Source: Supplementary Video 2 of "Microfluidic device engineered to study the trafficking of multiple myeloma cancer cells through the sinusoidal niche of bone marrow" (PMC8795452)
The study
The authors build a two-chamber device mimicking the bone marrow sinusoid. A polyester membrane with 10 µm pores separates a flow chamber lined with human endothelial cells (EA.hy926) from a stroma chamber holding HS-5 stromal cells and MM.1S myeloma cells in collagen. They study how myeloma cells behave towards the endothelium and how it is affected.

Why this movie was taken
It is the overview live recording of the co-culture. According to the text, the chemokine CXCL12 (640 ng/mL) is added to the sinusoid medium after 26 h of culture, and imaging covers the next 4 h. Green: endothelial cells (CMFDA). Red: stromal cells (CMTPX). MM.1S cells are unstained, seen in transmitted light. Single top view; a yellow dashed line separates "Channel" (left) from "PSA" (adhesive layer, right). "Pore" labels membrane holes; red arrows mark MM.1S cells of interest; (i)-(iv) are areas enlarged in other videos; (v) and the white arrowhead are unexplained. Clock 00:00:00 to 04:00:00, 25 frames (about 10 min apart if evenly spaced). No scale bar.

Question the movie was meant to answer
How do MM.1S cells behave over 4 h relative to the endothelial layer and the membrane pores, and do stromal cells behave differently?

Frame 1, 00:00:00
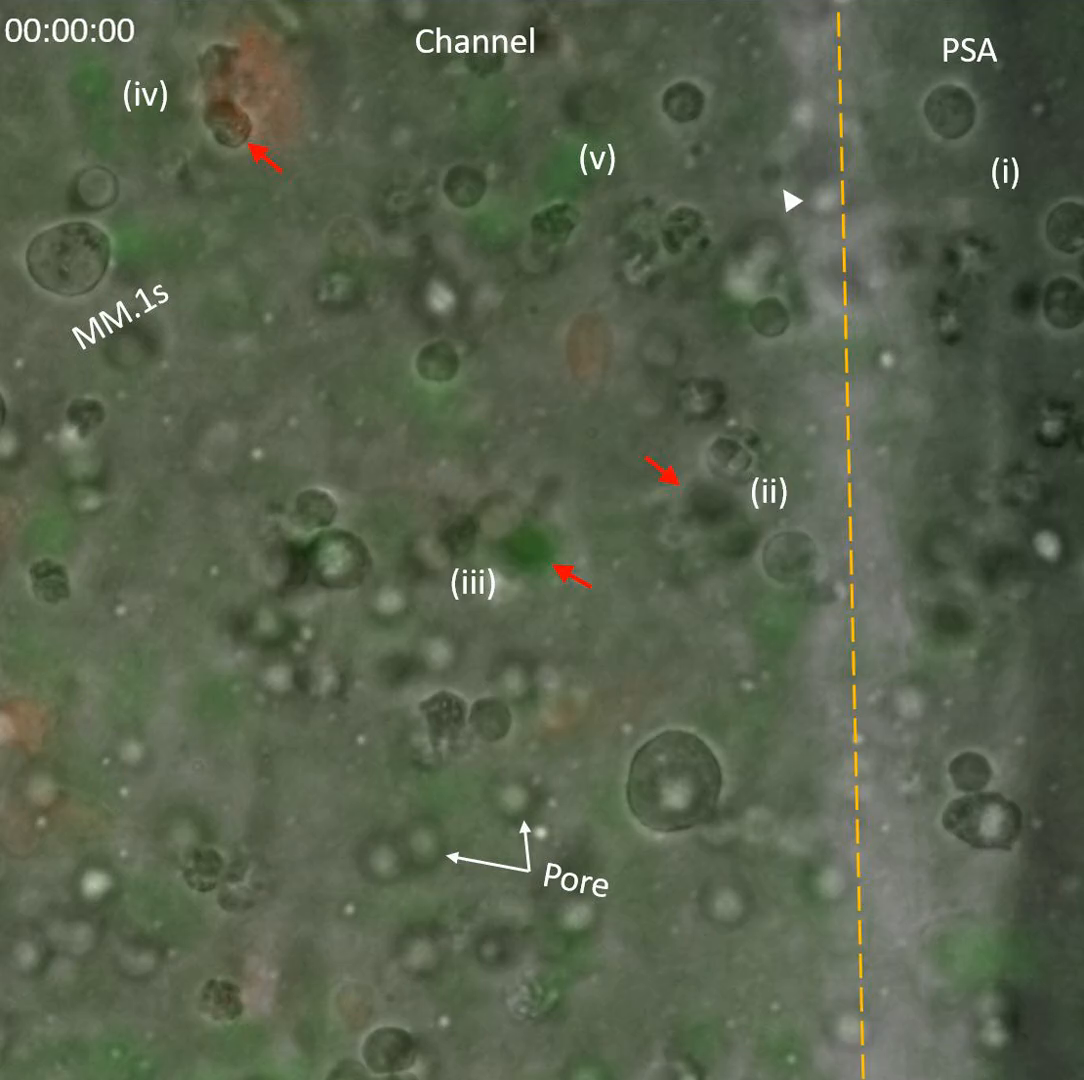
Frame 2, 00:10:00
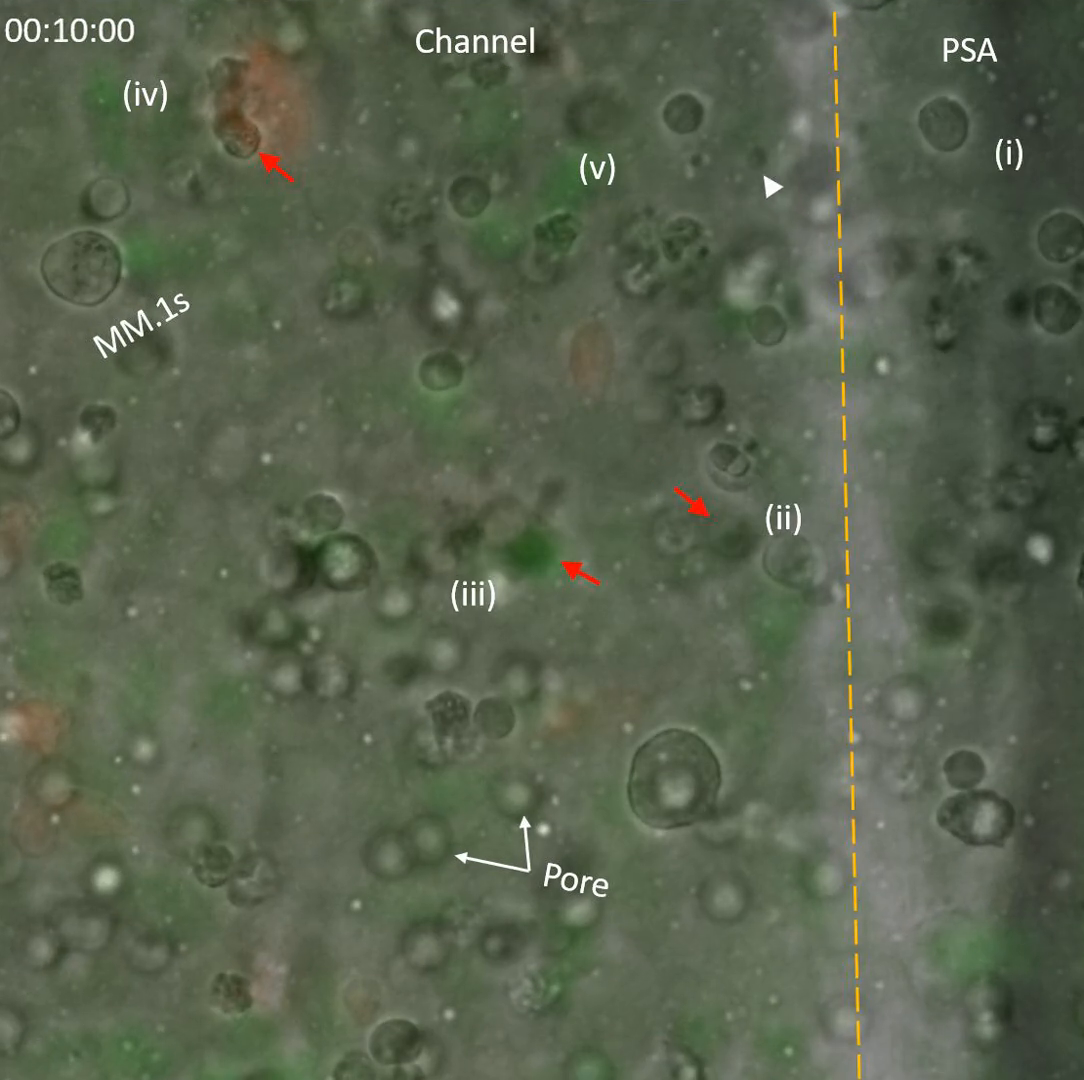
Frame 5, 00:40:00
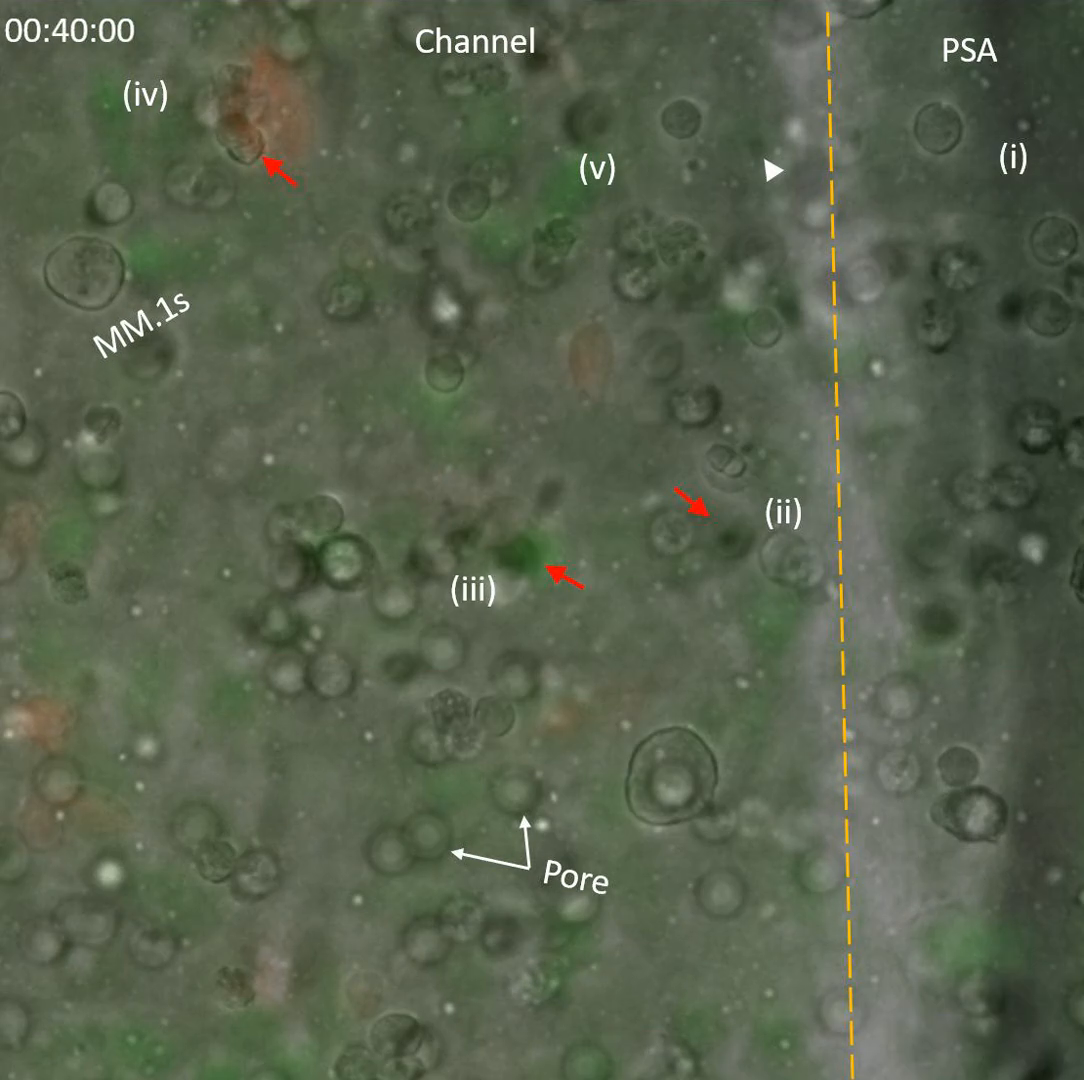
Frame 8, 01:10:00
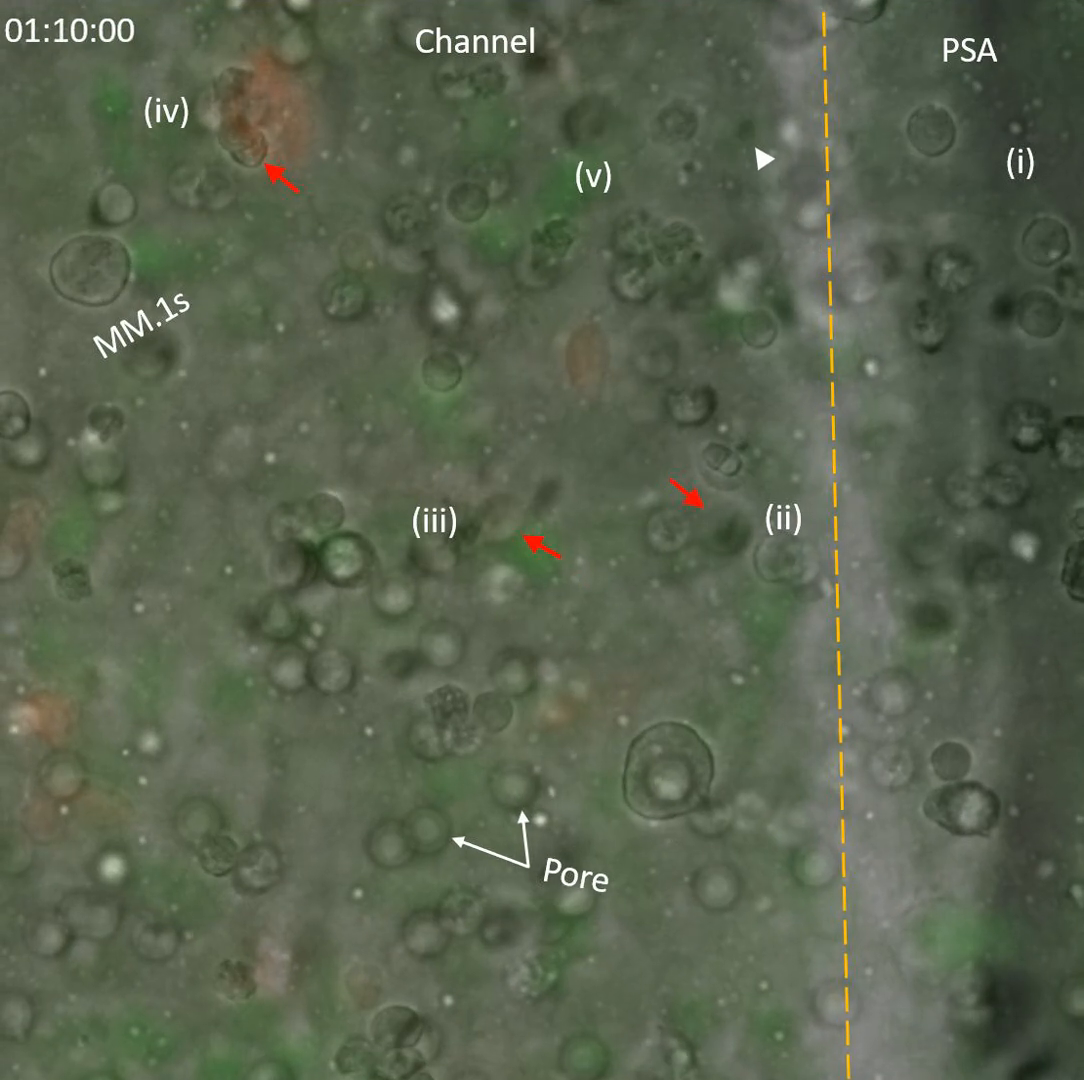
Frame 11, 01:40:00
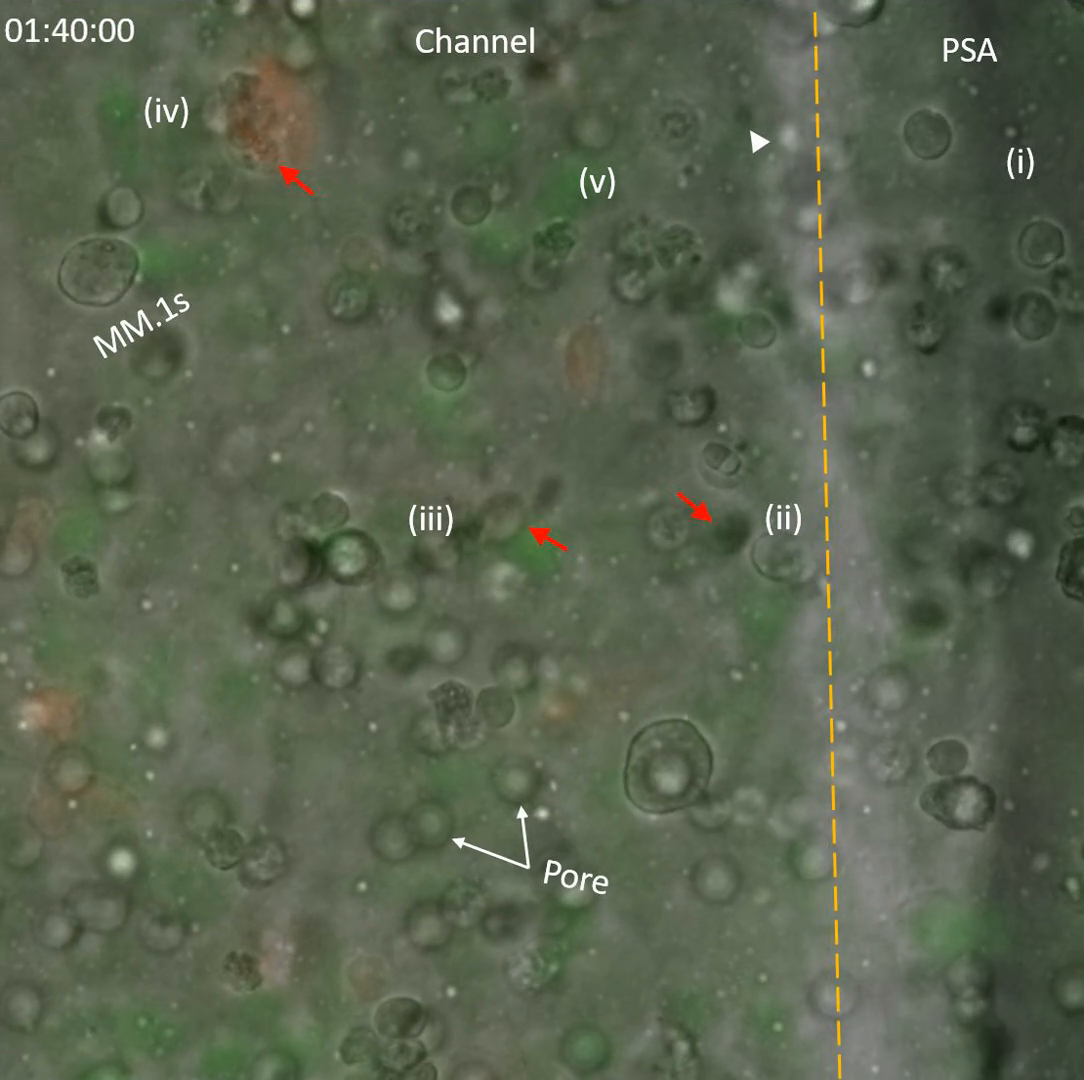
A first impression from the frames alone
Reversible pore entry: a myeloma cell vanishes, partly re-emerges on the same rim, then withdraws. Seen: the dark body beside the pore is gone by 00:10. A compact body sits on the same rim at about 02:20-02:40, and the rim is clear again by 02:50 with darkness over the pore. Known: a cell larger than a 10 µm pore must deform, and the nucleus often limits passage. Inference: the cell may hover in the pore and probe both sides instead of making a one-way transit, which endpoint counts of transmigration would miss. Identity is not continuous because the cell is out of sight for about two hours.

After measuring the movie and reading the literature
A cell lobe pokes back from a pore
A myeloma-like cell beside a membrane hole disappears within ten minutes; two hours later a smaller lobe appears over the same edge for three frames and withdraws, so vanishing at a hole need not mean the cell has finished crossing.

Myeloma cells leaving bone marrow must squeeze through gaps in the sinusoid wall. Here a membrane with 10 µm holes stands beneath the endothelium, and the authors label pore (ii) as a place where a cell transmigrates. The first reader suspected a less decisive event: entry, partial return, withdrawal.

First, what is untested. Nothing tracks the cell from 00:10 to about 01:50, there is no depth information, frames come at the same 10 min interval as medium replenishment, and no live recording without CXCL12 is supplied. Same cell, active probing and chemokine sensing are therefore not demonstrated.

What is seen, at one pore, once: a dark body up-left of pore (ii) at 00:00 is gone at 00:10. At 02:20-02:40 a smaller dark lobe sits on the same rim. Grey level falls from 71-79 to 53-56 for three frames and recovers to 79. Video 4 shows the same site with sharp pore rims: absent at f14, present at f15-17, absent at f18, while the neighbouring pore does not respond. This matters because the main movie jumps by about 8 px as the lobe goes, and Video 4 does not. Neither body carries visible label, as expected for MM.1S. Curved edges inside the hole appear before the lobe and vanish with it. I read this as a cell lodged in or behind the hole, extending and retracting a protrusion.

The repeat test is weaker than I first reported. Among nine pores tracked automatically, (ii) has the deepest rim dip, -5.1, but (iii) has -4.3 and a control pore -3.9. At (iii) a disc disappears between 40 and 50 min, and a pale lobe comes and goes from about 160 min, but at a different rim angle, over a green cell, and it is still there at the end. That could be ordinary spreading after crossing. Pore (iv) shows no return. The full sequence therefore holds at 1 of 3 labelled sites.

The paper describes these movies only as confirming migration. Fig 6 gives endpoint counts and Fig 7 permeability and fixed cells; neither shows a return. Repeated extension and retraction at constrictions is known for breast cancer cells, and neutrophils reverse out of endothelium. This is a single likely new case of known behaviour. Its practical use is a caution: disappearance at a pore should not be counted as a crossing without depth imaging of labelled cells.

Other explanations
1. A different unlabelled cell, already in the pore or arriving from the far side, makes the lobe (about 27%). For: about 2 h without tracking; smaller body. Against: same azimuth and contrast; no second dark disc seen approaching.

2. The cell crossed and the lobe is its edge spreading on the far face, an ordinary one-way transit (about 13%). For: the face is unresolved; at (iii) the lobe is paler and at a different angle from the disc, as this would predict. Against at (ii): same contrast sign as the f1 disc.

3. Focus or drift artefact (under 5%). For: the main-movie jump at f17-18. Against: the same loss in Video 4 without that jump; flat sharpness; unchanged neighbouring pore.

4. Blebbing of a stuck or dying cell. This overlaps with the main reading and is not excluded. For: rounded, fluctuating lobes at (iii) and beside one pore in Video 3. Against: the lobe at (ii) spans three frames, long for one bleb (established knowledge), though 10 min sampling could join several blebs.

5. Passive displacement by medium replenishment. Cannot be tested, because sampling and replenishment share a 10 min period.

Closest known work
Nearest opened: PMC11338266 (passages read). MDA-MB-231 cells in hydrogel dumbbells repeatedly push protrusions into a constriction; some retract, some lead to passage, and reverse transitions follow. Same: extension and withdrawal at a constriction. Differs: adherent carcinoma cells, no endothelium, no CXCL12, closed cavities. Left as new: one likely example in a myeloma-like cell at a 10 µm membrane pore in a marrow sinusoid device.

PMC7190919 (passages read): neutrophils that partly or fully breached endothelium go back to the lumen, about 20-40% in leaky vessels. Same: incomplete or reversed crossing. Differs: neutrophils in vivo, starting from the lumen, chemokine leakage as cause.

PMC4183660 (passages read): tumour cells incorporate into endothelium before crossing; no withdrawal in those passages.

PMC4504024 (abstract; a term search of the text gave no match): neutrophil reverse transendothelial migration.

PMC7802348 (abstract only): CXCL12gamma, myeloma adhesion and migration.

PMC12307229 (abstract only): leukocytes push to dilate narrow paths.

Ten title-and-abstract searches found no myeloma cell withdrawing at a pore; this does not cover full texts or closed papers.

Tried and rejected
- Broad sector averages around pores in Video 4: contaminated by arrow overlays; replaced by a local lobe window.
- Whole-annulus RMS: dominated by slow drift, also at control pores; gave no evidence for return.
- That run crashed before the Video 3 pores, and the survey did not pick up the Video 3 pore with the lobe, so that lobe is by eye only.
- The survey found only 9 pores, lost heavily masked ones, and included no angle free of arrows for the (iii) disc side after f5.
- Site (iii) as a second full example: rejected after checks. Its rim trace at 30 degrees dips in f17 (-3.1) and f25 (-1.3), but is bright in between (up to +10.1 in f21), so it is a changing edge, not a steady dark body.
- Site (iii) as proof of an unlabelled cell: rejected. G minus R is 35 in f1, 27 in f6, background 12.
- The difference-map mask covered the body, so its value was read unmasked.

